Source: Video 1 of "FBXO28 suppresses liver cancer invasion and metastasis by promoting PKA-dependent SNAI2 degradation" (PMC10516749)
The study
The authors raise or lower the level of FBXO28, a substrate receptor of SCF ubiquitin ligase complexes, in human hepatocellular carcinoma cell lines, and test what this does to migration, invasion and metastasis.

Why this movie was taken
It is the control half of a pair of wound-healing movies. Huh7 cells were transfected with an empty vector for 48 h; the companion movie shows cells overexpressing FBXO28-Flag. Cells were seeded in 96-well plates (20,000 per well), the confluent layer was scratched automatically, and the cells were then kept in serum-free medium. Images were taken on a BioTek Lionheart FX. The view is a single greyscale transmitted-light panel with no fluorescent marker; the scratch runs from top to bottom. No clock is printed, and the frame interval and total duration are not given for this movie. A scale bar is at lower right, but its label is not legible here.

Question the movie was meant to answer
How do the scratch and the cells along its edges change over time in control cells?

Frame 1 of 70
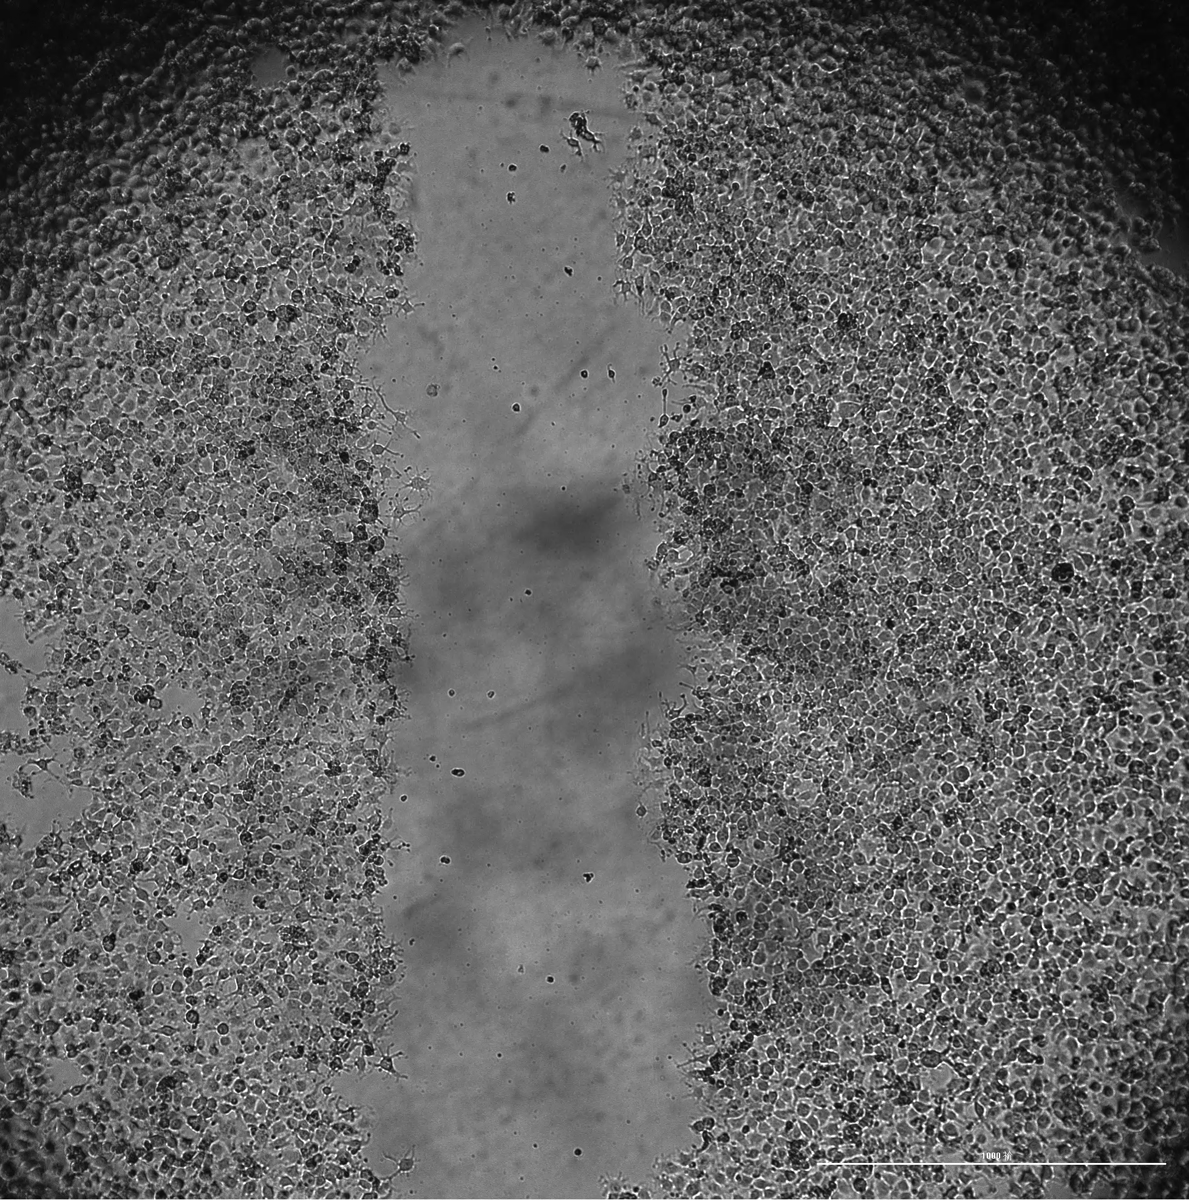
Huh7 hepatocellular carcinoma cells form an epithelial-like sheet here, and the scratch has turned part of that sheet into two free edges facing bare substrate. In epithelial sheets generally, cells that lose neighbours on one side polarise toward the space: Rac- and Arp2/3-driven actin pushes out lamellipodia, integrins grip the substrate, myosin II pulls the body forward, and junctions pass the pull to the rows behind. The empty-vector cells should have only their endogenous FBXO28, so they set the baseline against which overexpression is judged. Serum-free medium should limit proliferation and favour migration and spreading as the main route of closure, but it does not rule out division.

At this point the wound, about 670 µm wide on average, is open along its full length, with only scattered rounded cells or fragments inside it. The packed cells behind keep a cobblestone arrangement, tighter on the right than on the left, where the sheet already has gaps away from the scratch. Both margins are ragged: many edge cells are dark, rounded or clumped, and some extend thin, branched processes into the gap. These could be retraction fibres left as cells shrank back, or exploratory protrusions of attached, living cells; one frame cannot separate them. Broad, flat lamellipodia are not evident, so organised advance has probably not begun.

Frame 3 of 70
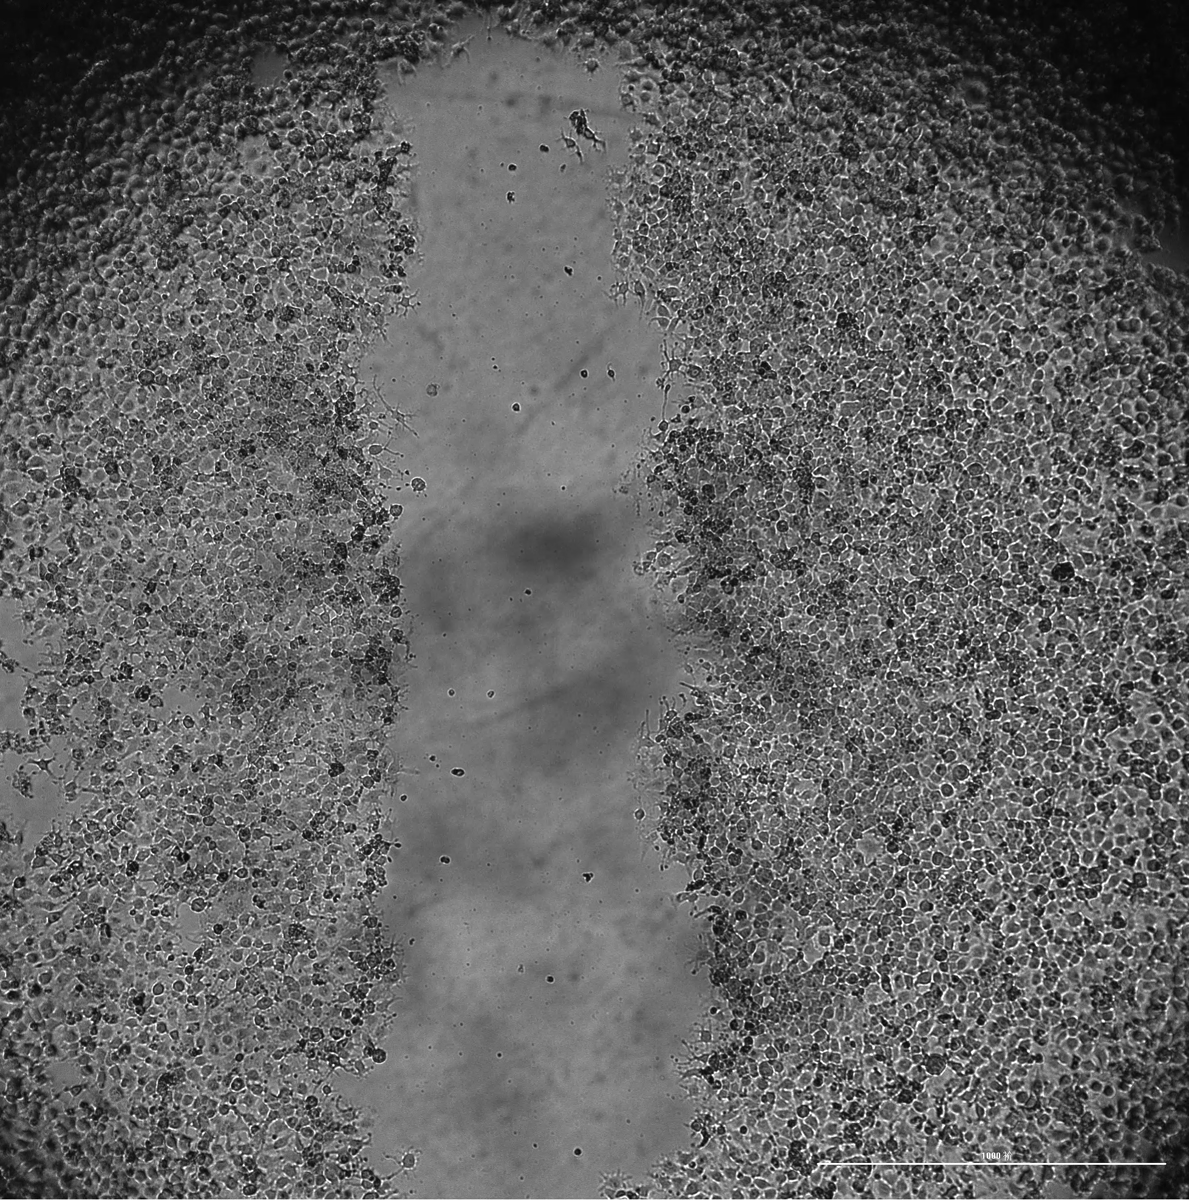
The wound edges have not begun to advance; the clearest change is that a few edge cells have let go of the substrate and rounded up, most likely to divide. Along the upper-middle part of the left margin, two star-shaped cells with branched processes are now compact, near-spherical bodies, and one has a bright rim with fine stubs around it. Another lower on the same margin has also pulled in its spikes and become a ball. Cells entering mitosis behave this way: CDK1–cyclin B1 makes focal adhesions come apart, the margins retract leaving thin fibres, and the body rounds to make room for the spindle [PMC9106588]. All three round up almost where they stood. Injury, death or temporary rounding cannot be excluded until daughters or renewed spreading appear.

Other edge cells keep their processes, including many on the right margin. The gap is as wide as before, within about 1%, and no broad lamellipodia or coordinated movement of the rows behind is evident. The sheet is probably still in the lag before migration.

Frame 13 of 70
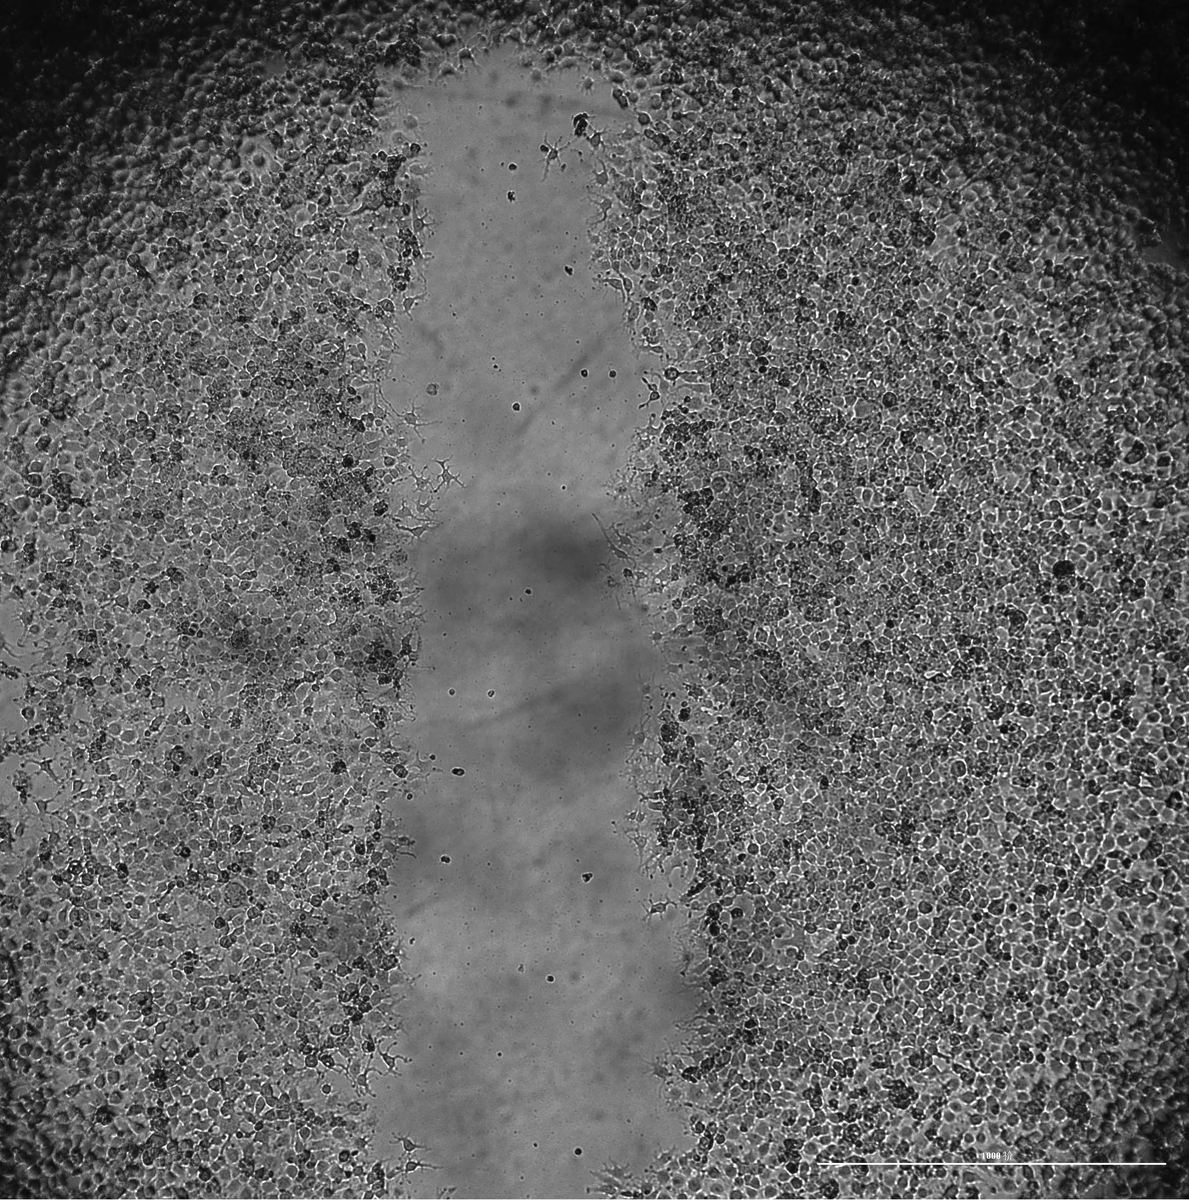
The lag is over: edge cells on both sides have spread and crawled into the wound, mostly as individuals with branched processes rather than as a smooth front. The gap has lost about 12% of its area, less in the lowest part than elsewhere, while the loose fragments inside it stay put, so the margins really advanced. On the right, pale, spread cells now reach beyond the dark, clumped rim, which has moved less and may be partly damaged.

The cells that rounded up on the left margin have divided. Early in the interval each ball was replaced by two small, spiky cells, and the daughters then spread and crept forward, so that the outermost is now roughly 80 µm ahead of its mother's place. Integrin adhesion and actin-driven protrusion probably underlie this respreading. Division therefore goes on at the edge despite the lack of serum, and supplies some of the cells that lead.

Bare patches far to the left of the scratch fill over the same period, so cells spread into any free space. The rows behind remain cobblestone-like: packed cells about 130 µm behind the right edge shift only some 10 µm toward the wound, and deeper ones hardly at all.

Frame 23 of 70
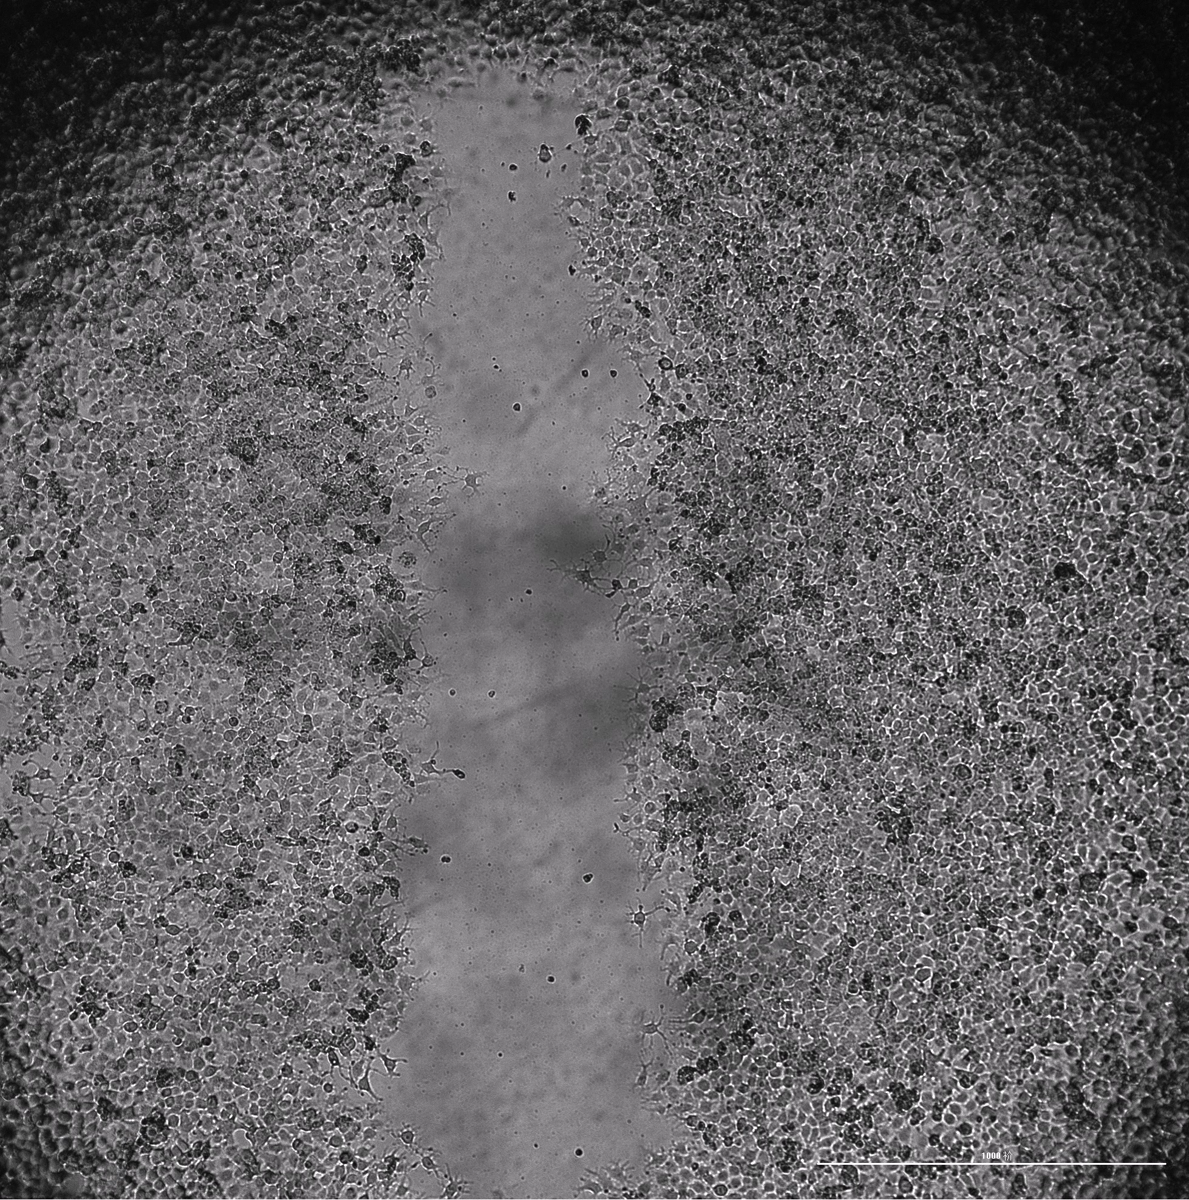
The cells are now migrating steadily into the wound from both sides, and part of the front is starting to move as a connected sheet. The gap narrows most in its upper half, where the right margin now holds a continuous band of pale, spread cells ahead of the darker packed rows. Neighbours there have probably kept their junctions while crawling, so my earlier description of mostly individual advance no longer fits this stretch. Followers move far less: cells about 130 µm behind the right edge have shifted some 20 µm since the start, and rows beyond about 450 µm have not moved toward the wound. A large dark clump deep in that sheet also stays in place.

Elsewhere, branched cells lead. Just above mid-wound on the right, two neighbours take turns: one shortens its long process and edges forward, while a flatter cell beside it spreads, throws a new long arm across the gap and becomes the leader. Lower down, a star-shaped cell moves about 60 µm out from the same margin. A rounded cell just behind the right edge shows a bar across it, probably a metaphase plate, so division continues. A lone branched cell near the top of the wound has lost its arms and become compact, through mitosis, temporary rounding or death.

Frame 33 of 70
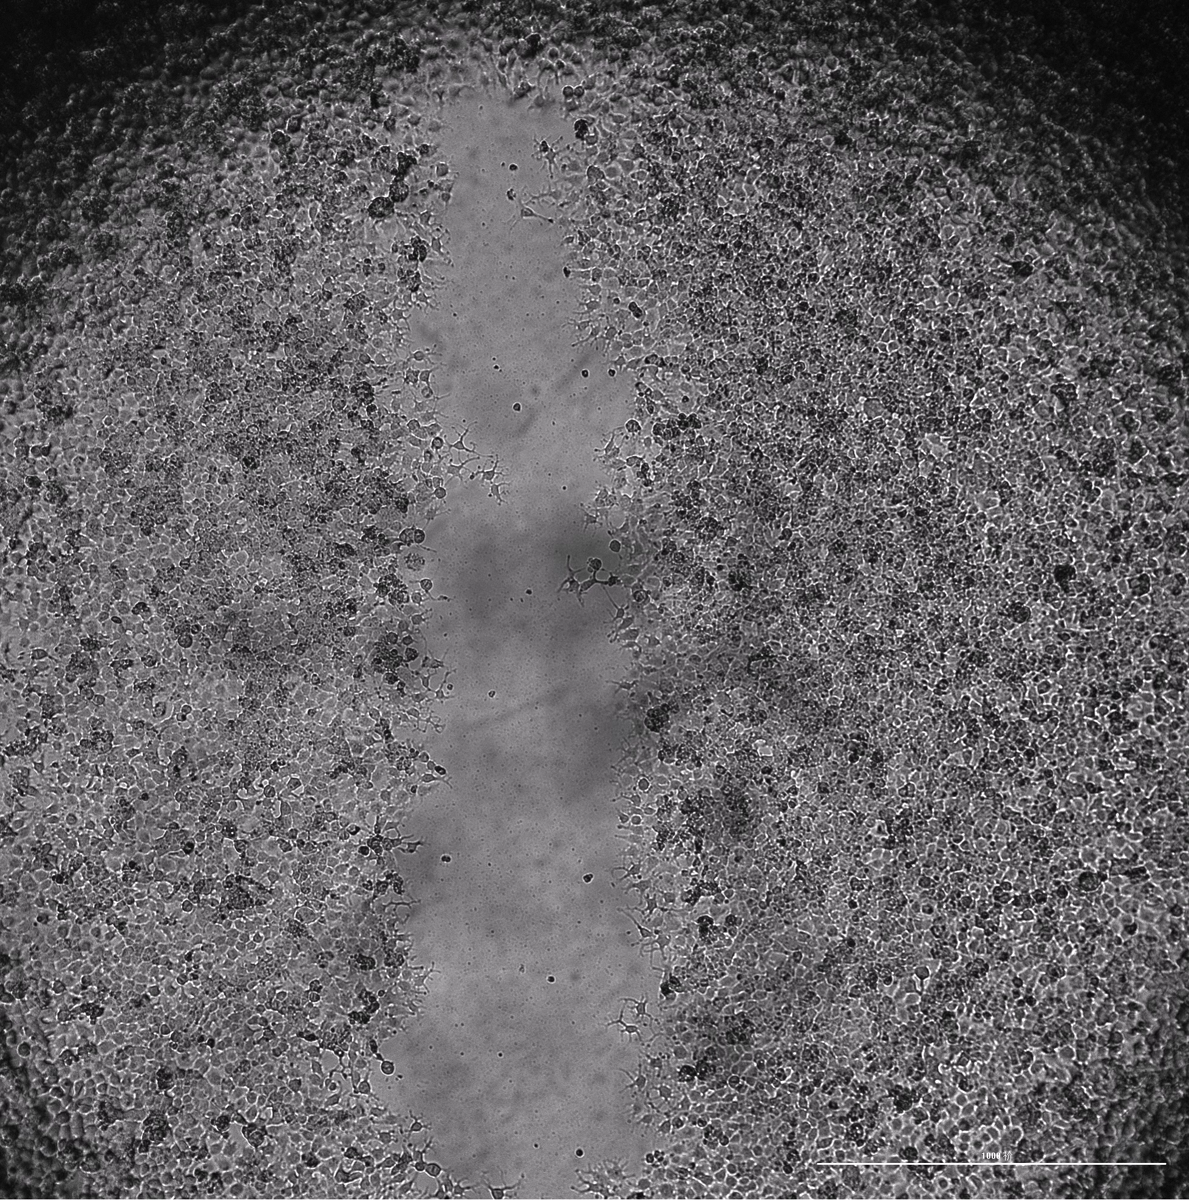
The cells keep migrating inward from both margins while several of their leaders divide, and the gap is down to about 65% of its starting area. Just above mid-wound, the foremost branched cell on the right margin pulls in its arms, becomes a dark ball, and is replaced at the next time point by two small spiky cells side by side, which push new arms into the gap. The foremost cell on the left margin does the same: it rounds up with a bar across it, the look of chromosomes lined up at metaphase, and two daughters then spread in its place. Those daughters form much of the branched cluster that now reaches well into the space from the left. What looks like a collapse of leaders is therefore mostly mitotic rounding, followed by renewed adhesion.

Near the top, the lone cell that had become compact is branched again, which argues against death. Below it, another cell has pulled away from the right margin and crawled more than 100 µm into the gap, trailing a long tail.

Lower on the right, pale cells have moved slightly ahead of a dark clump that stays put, so they are bypassing it rather than pulling it along. The deep right-hand clump also remains still, while the last bare patches far to the left, mostly filled earlier, close.

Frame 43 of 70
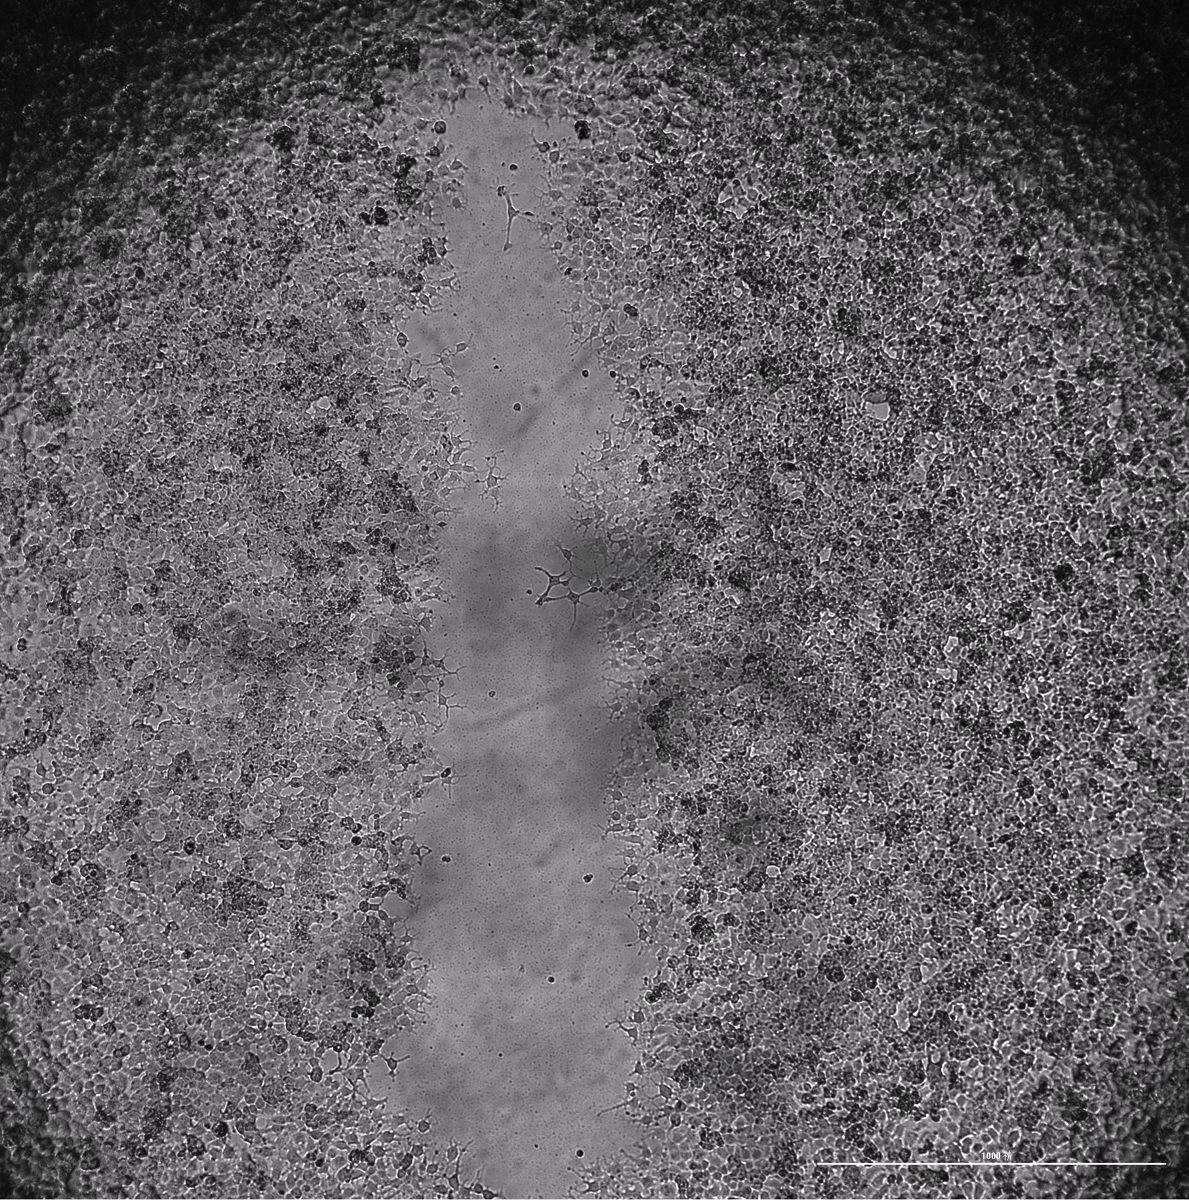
The Huh7 edge cells are still moving inward, and gaps behind the scouts are being filled, so the front is becoming more connected in places. Just above mid-wound, the leaders on the right margin, some of them daughters of the earlier division, have spread into a small network joined by long arms, its tip reaching farther into the gap. They probably keep adhesive contact with one another while their leading processes find new grip. Behind them another edge cell rounds up and splits in two early in the interval.

On the same margin just above them, and again in the lower half, pale, spread cells now sit close behind the spiky leaders, which look less isolated. The left margin gains at least as much, chiefly above mid-wound, where cells fill in behind the branched cluster. Near the top, the cell that crawled out of the right margin has stretched into a long three-armed shape, one arm holding a loose fragment, and has slowed to a few tens of µm of travel. The original lone cell is now almost back within reach of the advancing right edge.

The deep right-hand clump has not moved, though small pale patches have appeared within that packed sheet. These could be flattened cells or gaps left by retraction or cell loss; the contrast cannot distinguish them.

